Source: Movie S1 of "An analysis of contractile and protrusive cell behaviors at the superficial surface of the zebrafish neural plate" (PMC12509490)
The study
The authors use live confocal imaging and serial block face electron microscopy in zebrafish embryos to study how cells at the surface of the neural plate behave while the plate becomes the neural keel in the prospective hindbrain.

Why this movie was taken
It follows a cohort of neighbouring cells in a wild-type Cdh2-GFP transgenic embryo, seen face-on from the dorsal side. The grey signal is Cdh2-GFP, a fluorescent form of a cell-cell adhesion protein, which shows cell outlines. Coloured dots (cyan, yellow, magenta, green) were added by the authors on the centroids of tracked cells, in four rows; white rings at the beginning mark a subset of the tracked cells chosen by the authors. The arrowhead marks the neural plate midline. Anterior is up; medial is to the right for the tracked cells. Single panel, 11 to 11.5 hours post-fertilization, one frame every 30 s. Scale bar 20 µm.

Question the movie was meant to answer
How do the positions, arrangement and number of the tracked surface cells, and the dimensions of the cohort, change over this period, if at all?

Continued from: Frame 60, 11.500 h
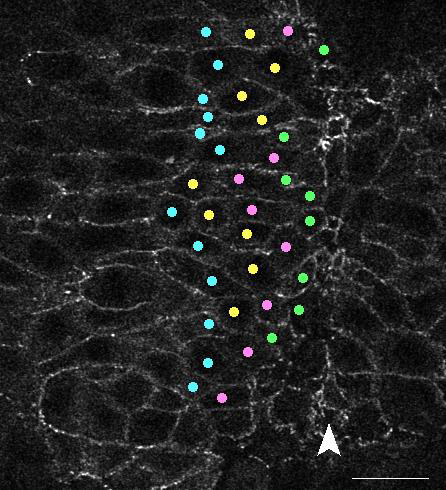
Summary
N-cadherin (Cdh2) joins the surface progenitors of the neural plate into a sheet that converges on the midline and narrows as cells leave its surface, probably by internalizing. Between 11.0 and 11.5 h the medial row went from about 47 to 8 µm from the midline while staying in a largely coherent sheet. Tracked cells fell from 60 to 37. The first losses came near 11.04 h, followed by intermittent loss and bursts near 11.24 and 11.32–11.34 h. The two medial rows lost 16 of 32 cells and the two lateral rows 7 of 28. Exit was not confined to the midline: cells left roughly 12 to 60 µm from it, about half of them farther than 37 µm.

Many lost cells first shrank to small profiles at Cdh2-rich junctions or meeting points (11.02–11.04, 11.08–11.10, 11.23–11.25 and 11.42–11.46 h). No lasting holes opened, and neighbours often moved together. This supports constriction and internalization, although the face-on view cannot show sinking; elsewhere, medial cells of this plate progressively reduce their dorsal surface before leaving the imaging plane (PMC6372647). By 11.5 h many remaining cells were elongated mediolaterally. One anterior cell was pinched by inward-folding borders at 11.19–11.20 h, probably dividing; its small tracked part left by 11.24 h, so partial surface constriction is not excluded.

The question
The movie answers clearly for position, number and dimensions, but only partly for mechanism. The cohort moved about 40–45 µm toward the midline and lost 23 of 60 tracked cells (compare 11.000, 11.339 and 11.500 h). The average distance between lateral and medial rows fell from about 31 to 25 µm, although the extreme width stayed near 40 µm because the rows became less straight. Overall length fell from about 108 to 95 µm, mainly because end cells left; the surviving end cells of individual rows moved apart or together by 5 µm or less, so there was no consistent elongation. The four-row order largely persisted, with gaps and local neighbour changes. Progressive surface loss explains this better than convergent extension by intercalation, but some disappearances could be tracking failures.

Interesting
1. The ringed cells are almost all cells that later leave: 16 of the 17 disappear by the simplest tracking, and the last may too, since two close neighbours are hard to tell apart at 11.373 h. Only six or seven of the 43 unringed cells go. My confidence in the match is high, but not in why these were chosen. Measuring early surface area and Cdh2 in all 60 would show whether exit is foreseeable.

2. Small surfaces with bright Cdh2 become prominent along the midline by 11.34 h. They could be constricting apices or a forming adhesive seam. I am confident of the pattern, but not its cause, as focus may contribute. Simultaneous myosin and membrane imaging in depth, with local myosin inhibition, would test it.

3. Anterior lateral-row cells become closely spaced along the anterior-posterior axis (some from about 9 to under 5 µm apart) and elongated mediolaterally by 11.5 h, while a cell from the next row occupies a gap left farther posteriorly. Medial pulling or active protrusion could explain this. The geometry is fairly clear, the force uncertain. Laser cuts at junctions and mosaic labelling of basal protrusions could distinguish them.

